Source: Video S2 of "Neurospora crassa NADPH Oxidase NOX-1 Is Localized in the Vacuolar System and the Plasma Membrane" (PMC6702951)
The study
NADPH oxidases make superoxide by passing electrons from NADPH to oxygen. In this filamentous fungus NOX-1 is needed for normal hyphal growth, asexual and sexual development and cell fusion. The authors tag NOX-1 with the red fluorescent protein mCherry and image living cells to find where in the cell it is located.

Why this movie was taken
It is part of the basic description of NOX-1 during hyphal growth, before comparison with organelle markers. A living hypha on agar medium is filmed by laser scanning confocal microscopy (63x oil objective). Red is NOX-1::mCherry; grey is the simultaneously recorded bright-field image, merged in one panel. The strain is probably a nox-1 deletion mutant expressing nox-1::mCherry from the strong ccg-1 promoter, but the caption does not say so. No drug treatment is mentioned. There are 15 frames; the frame interval is not given and no clock is printed. Scale bar 10 µm.

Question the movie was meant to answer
Where is NOX-1 along a growing hypha, what do the labelled structures look like, and does the pattern change as the hypha grows?

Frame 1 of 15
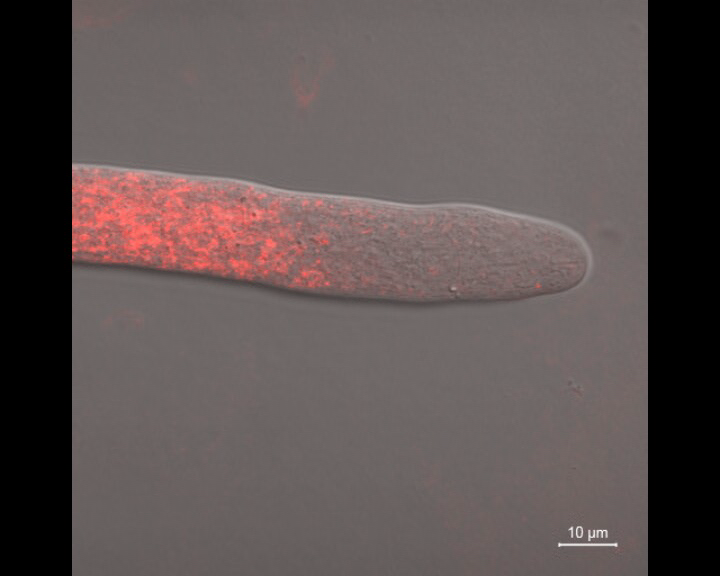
A Neurospora hypha is a tube that extends only at its apex, where secretory vesicles, gathered at the Spitzenkörper in growing tips of this fungus, deliver membrane and wall-building enzymes. Turgor drives expansion, and microtubules and cytoplasmic flow carry organelles forward from behind. NOX-1 is a membrane protein made at the ER, and where it resides decides which compartment or surface receives its superoxide. The movie asks whether NOX-1 rides to the tip with the growth machinery or stays on internal membranes further back.

This leading hypha, about 17 µm wide, has a smooth tapered dome and lengthwise-streaked cytoplasm, as expected of a polarized, intact cell, though one frame cannot show that it is extending. NOX-1::mCherry is strongly polarized away from the apex: a dense mesh of short, branching threads and clumps fills the hypha up to roughly 45 µm behind the tip, then thins to scattered faint elements and one small spot near the apex. Neither an apical cap nor a continuous plasma-membrane outline is evident. The mesh is probably an endomembrane system. The vacuolar system is a good candidate: in Neurospora, prevacuolar compartments 1-3 µm across begin about 25 µm behind the apex and give way further back to a tubular vacuole network [PMC10124863]. ER, where a related NADPH oxidase resides in Botrytis [PMC3572182], and mitochondria are not excluded. Because mCherry survives vacuolar proteolysis, some signal could also be cleaved tag.

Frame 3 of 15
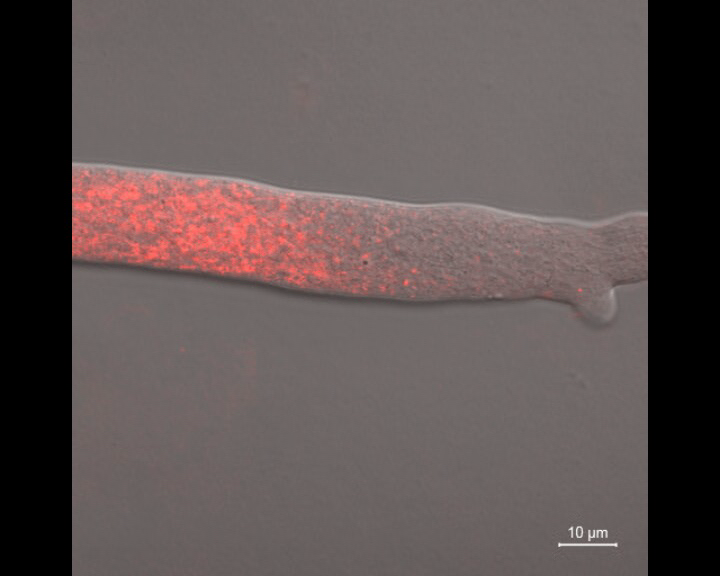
The hypha is extending at its apex and has started a branch. The tip advances about 9 µm in one interval, then leaves the field, while the bends in the wall further back stay in place, so expansion is confined to the apical region. The new tip narrows to about 12 µm and veers, leaving a shoulder on one flank of the old dome that swells into a rounded bud. This sequence fits apical branching, in which secretion splits between two sites; the trigger is unknown, and stress from imaging is possible.

NOX-1::mCherry does not accumulate at either site: the bud holds no cap or rim, only a small spot near its base. The NOX-1 mesh shifts its elements between frames, and its dense front moves forward by about 7 µm over both intervals, less than the tip covers in the first interval alone. The mesh is therefore probably being carried and remodelled as an organelle system that trails the apex. NOX-1 is unlikely to be concentrated on the vesicles building these tips, though amounts below detection are not excluded.

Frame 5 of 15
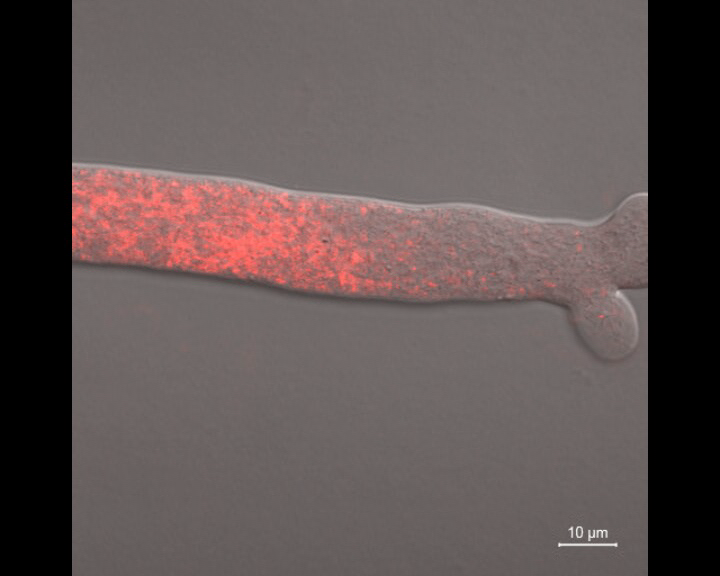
The hypha is now expanding sideways near its growing region, not only lengthening. The bud gains about 6 µm, most of it in the first half of the interval, then rounds out to about 10 µm wide. Beyond the neck, the main hypha widens from about 12 to 16 µm while the neck and older wall hold their shape. The young wall is therefore still yielding to turgor, and secretion is probably less tightly focused than in a fast tip; a stall from light stress is possible, though the main apex is out of view.

The NOX-1 mesh moves roughly 7 µm toward the neck, and gaps open in it further back, consistent with forward transport of an existing organelle network. Sparse NOX-1 threads now reach the bud base and a few lie inside the bud, yet neither the bud dome nor its rim is labelled. NOX-1 thus seems to enter the branch late, with its organelle, rather than mark the surface where growth occurs.

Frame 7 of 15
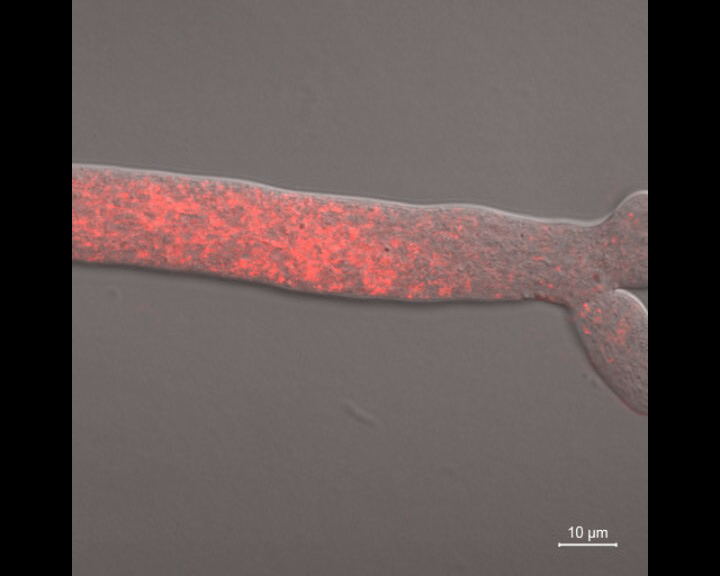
The side branch has become a fast-growing hypha. Its dome advances about 4 µm in the first half of the interval, then at least 6 µm more as it leaves the field. The main hypha beyond the neck no longer widens, so its lateral wall has probably stiffened. The branch's acceleration argues against the stall I suggested earlier, at least at this site.

The dense NOX-1 mesh moves forward with the cytoplasm. Its brightest region and a dark granule beside it both shift about 11 µm, faster in the second half, which fits bulk flow feeding the growing tips, though motor transport may contribute. NOX-1 clumps and short threads now fill more of the branch's rear half, and a few lie in the main hypha past the neck. The growing end stays largely empty of labelled organelles, but a thin, faint NOX-1 line follows the edge of the branch's young dome in both steps. The bud had no such line, and the trunk wall has none. A weak plasma-membrane pool at this young surface is therefore possible, though the line barely exceeds the cytoplasm just inside and is too faint to be certain. Most NOX-1 still follows growth on internal organelles, with no thick apical cap, although the branch apex is now partly out of view.

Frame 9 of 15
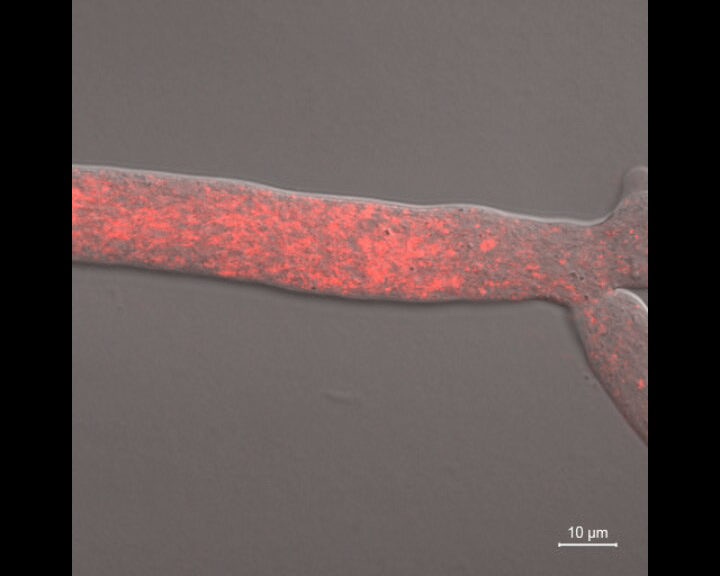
The hypha seems to set up a second growth site: a pale, rounded bud rises about 4 µm from the flank opposite the first branch, just past the neck. I suggested the wall there had stiffened. If so, it has been softened again locally, probably by vesicles redirected to a new polarity site, though the bud is cut off by the field edge.

The cytoplasm keeps streaming forward. The brightest part of the NOX-1 mesh and a dark granule within it travel about 13-15 µm, slightly faster in the second half. Their shared movement strengthens the case for bulk flow toward the growing ends. A compact NOX-1 body runs ahead of the mesh: midway through the interval it is a ring about 3 µm across with a dimmer centre, and 6 µm further on it is a solid-looking clump about 2-2.5 µm across. A ring fits label on the boundary of an organelle. Prevacuolar compartments of Neurospora look like this, change shape within seconds and drift with bulk flow ahead of the tubular vacuoles [PMC10124863], so this body is probably one, without a marker to prove it. More threads and spots enter the neck, branch and main hypha beyond. The visible part of the new bud has no NOX-1 cap, so NOX-1 again arrives with moving organelles after growth has begun.

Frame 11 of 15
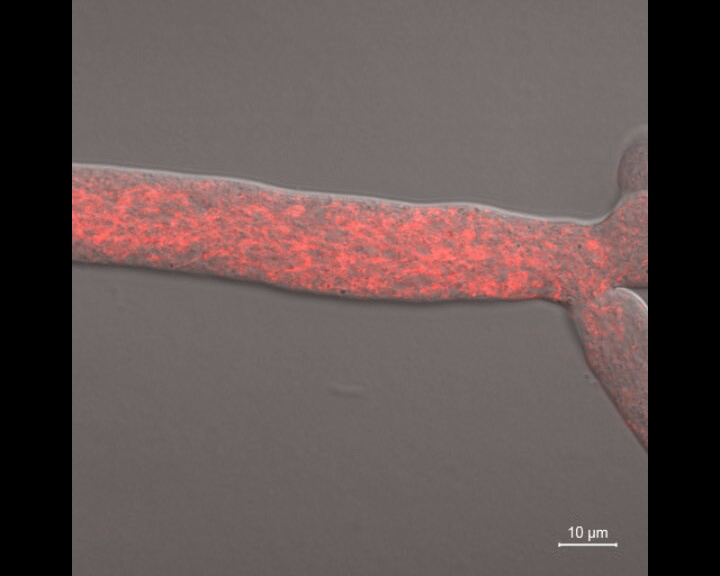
The second bud is now clearly a growing branch, so the hypha is feeding three routes of growth past the neck. Its dome rises about 7 µm, faster in the second half, while the walls of the trunk and neck stay in place. Secretion has therefore probably become focused at this new site, with turgor extending the softened wall.

NOX-1 is still being delivered with the cytoplasm. The front of the dense mesh reaches the neck, and what appears to be the same compact body travels roughly 18 µm into the junction, speeding up from about 7 to 11 µm per interval. More cytoplasm drawn through a narrowing channel would explain this, although motors may add to it. Flow is uneven across the trunk: a dark granule touching the wall moves only about 5 µm, while the NOX-1 mesh in mid-hypha shifts about 11 µm. Drag at the wall would slow organelles this way in pressure-driven flow, although tethering of that granule is possible. NOX-1 threads become denser in the base of the first branch, while the new branch shows only faint, diffuse signal in its visible part, without a cap or rim. The mesh behind is looser and streaked lengthwise, as expected if such shear stretches an organelle network, but its identity remains unresolved.

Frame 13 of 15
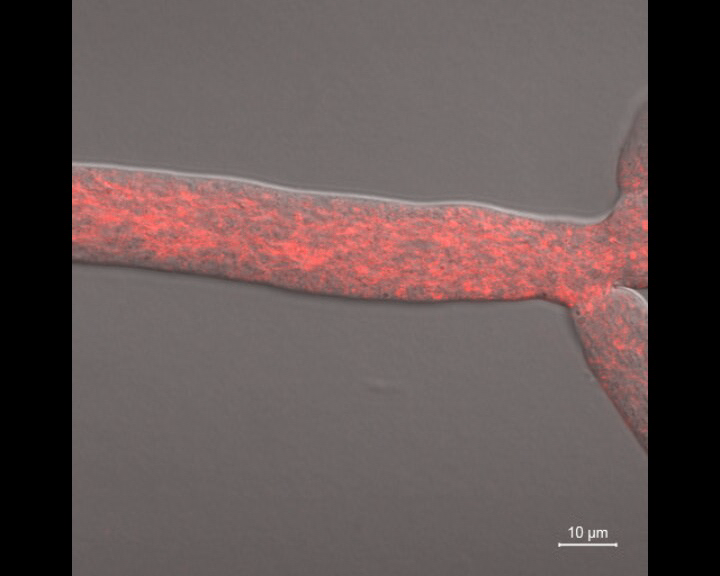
The second branch keeps growing, and NOX-1 now enters it from the base, completing a sequence the first branch also showed: the wall bulges first and labelled organelles follow. The branch's visible edge advances about 6-7 µm at a fairly even pace, with its apex cut off by the field. NOX-1 clumps appear at its base in the first half of the interval and become scattered spots and threads further in by the end, while the visible distal part stays nearly empty, with no cap or rim.

The mesh no longer ends at the neck; it runs into all three routes and has thickened in the main hypha and the first branch. The compact clump probably passed through the junction, about 6 µm in the first half, and cannot be followed afterwards. Lengthwise streaking of the trunk mesh still fits flow toward the tips, though motors could distribute organelles too. NOX-1 thus behaves as cargo of a subapical organelle network, whose identity needs compartment markers.

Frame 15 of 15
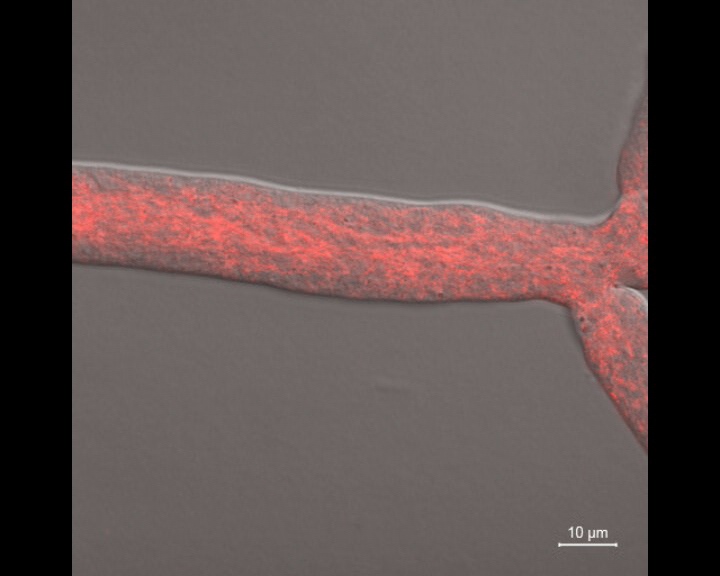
The hypha has turned its young branching region into mature, organelle-filled trunk while the second branch still elongates. That branch's visible flank extends several micrometres, and NOX-1 clumps and threads follow from its base by about 5 µm. In the first branch, labelled material first packs the base, then spreads farther in as more threads and spots, so delivery continues there too. Two dark granules at that base barely move in the second half, probably held in a sheltered corner or tethered near the wall, so flow does not carry all organelles equally.

In the trunk, NOX-1 now runs in longer lengthwise streaks, densest along the middle and sparser beside the walls, the latest step of an alignment that has been building since the second bud appeared. The mid-hypha mesh moves about 18 µm, faster than in any earlier interval, while a dark granule beside the wall covers about 10 µm. Faster central flow is therefore a likely cause of the alignment, and more growing ends would demand more flow; microtubules could also contribute. Walls there stay unlabelled. NOX-1 thus colonizes each region after it forms, favouring internal organelles; late arrival and bulk movement make the vacuolar system plausible, but ER remains possible, and the current apices are out of view.

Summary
A Neurospora hypha grows by secreting membrane and wall material at restricted sites, while turgor stretches the young wall and cytoplasm carries organelles forward. Frame numbers are the only clock here. At frame 1 the apex is a single dome, and NOX-1::mCherry forms a dense mesh that thins out about 45 µm behind it. By frame 3 the tip has advanced more than 9 µm and begun a branch at its old shoulder. That bud is rounded by frame 5 and has become a hypha leaving the field by frame 7. A second bud appears opposite at frame 8 and elongates through frame 15, while the older trunk wall keeps its shape. The NOX-1 mesh moves forward throughout, together with dark granules, probably by bulk flow with some motor transport. If frames are evenly spaced, the mid-hypha mesh speeds up from about 3-5 µm per interval early to 8-9 late, as growing ends are added. Its dense front reaches the neck by frame 11, and labelled threads fill the bases of all three routes by frames 13-15. Growth comes first at each branch; NOX-1-bearing organelles follow.

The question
The movie answers partly. NOX-1 lies mainly on internal structures behind the growing region, seen as short branching threads, clumps, a mesh (frames 1, 5, 9) and one clear ring (frame 8). The pattern changes with growth: the mesh advances, enters branches from their bases, and becomes streaked lengthwise (from frame 9, strongest at 15). No apical cap appears on the first tip (frame 1) or on the first bud (frame 5). A faint line along the first branch's dome (frames 6-7) hints at a weak plasma-membrane pool but is near the limit of detection; later apices are outside the field. The organelle is not identified. The vacuolar system is the best guess: in Neurospora, ring-like prevacuolar compartments lie ahead of a tubular vacuole network and drift with bulk flow [PMC10124863]. ER and mitochondria remain possible, and overexpression or cleaved tag could distort the pattern.

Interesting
1. NOX-1-bearing organelles reach each branch after its wall has bulged. Concentrated NOX-1 may therefore not be needed locally to start a branch, although undetected amounts, or the faint line on the dome, could act. The order is clear for the first branch, less so for the cropped second one. Test: film NOX-1 at native expression with a Spitzenkörper marker and a plasma-membrane marker, and compare branch initiation in nox-1 mutants.

2. A NOX-1 body is a ring about 3 µm across at frame 8, a compact clump of 2-2.5 µm at frame 9, and seems to run ahead of the mesh into the junction by frame 11, covering 6, 7 and then 11 µm per interval. It is probably a prevacuolar compartment; a spherical vacuole or folded piece of network is also possible. I am moderately sure it is one object. Test: faster imaging with RAB-7 and V-ATPase markers and a vacuolar dye.

3. The trunk mesh becomes progressively streaked from frame 9 to frame 15, denser centrally than beside the walls. A granule beside the wall moves about half as far as the mid-hypha mesh (5 against 11 µm in frames 9-11), which favours flow shear; microtubules could also align it. One granule is thin evidence, it could be tethered, and a small late focal shift could contribute to the edge dimming. Test: z-stacks, tracer particles, microtubule depolymerization and osmotic slowing of flow.

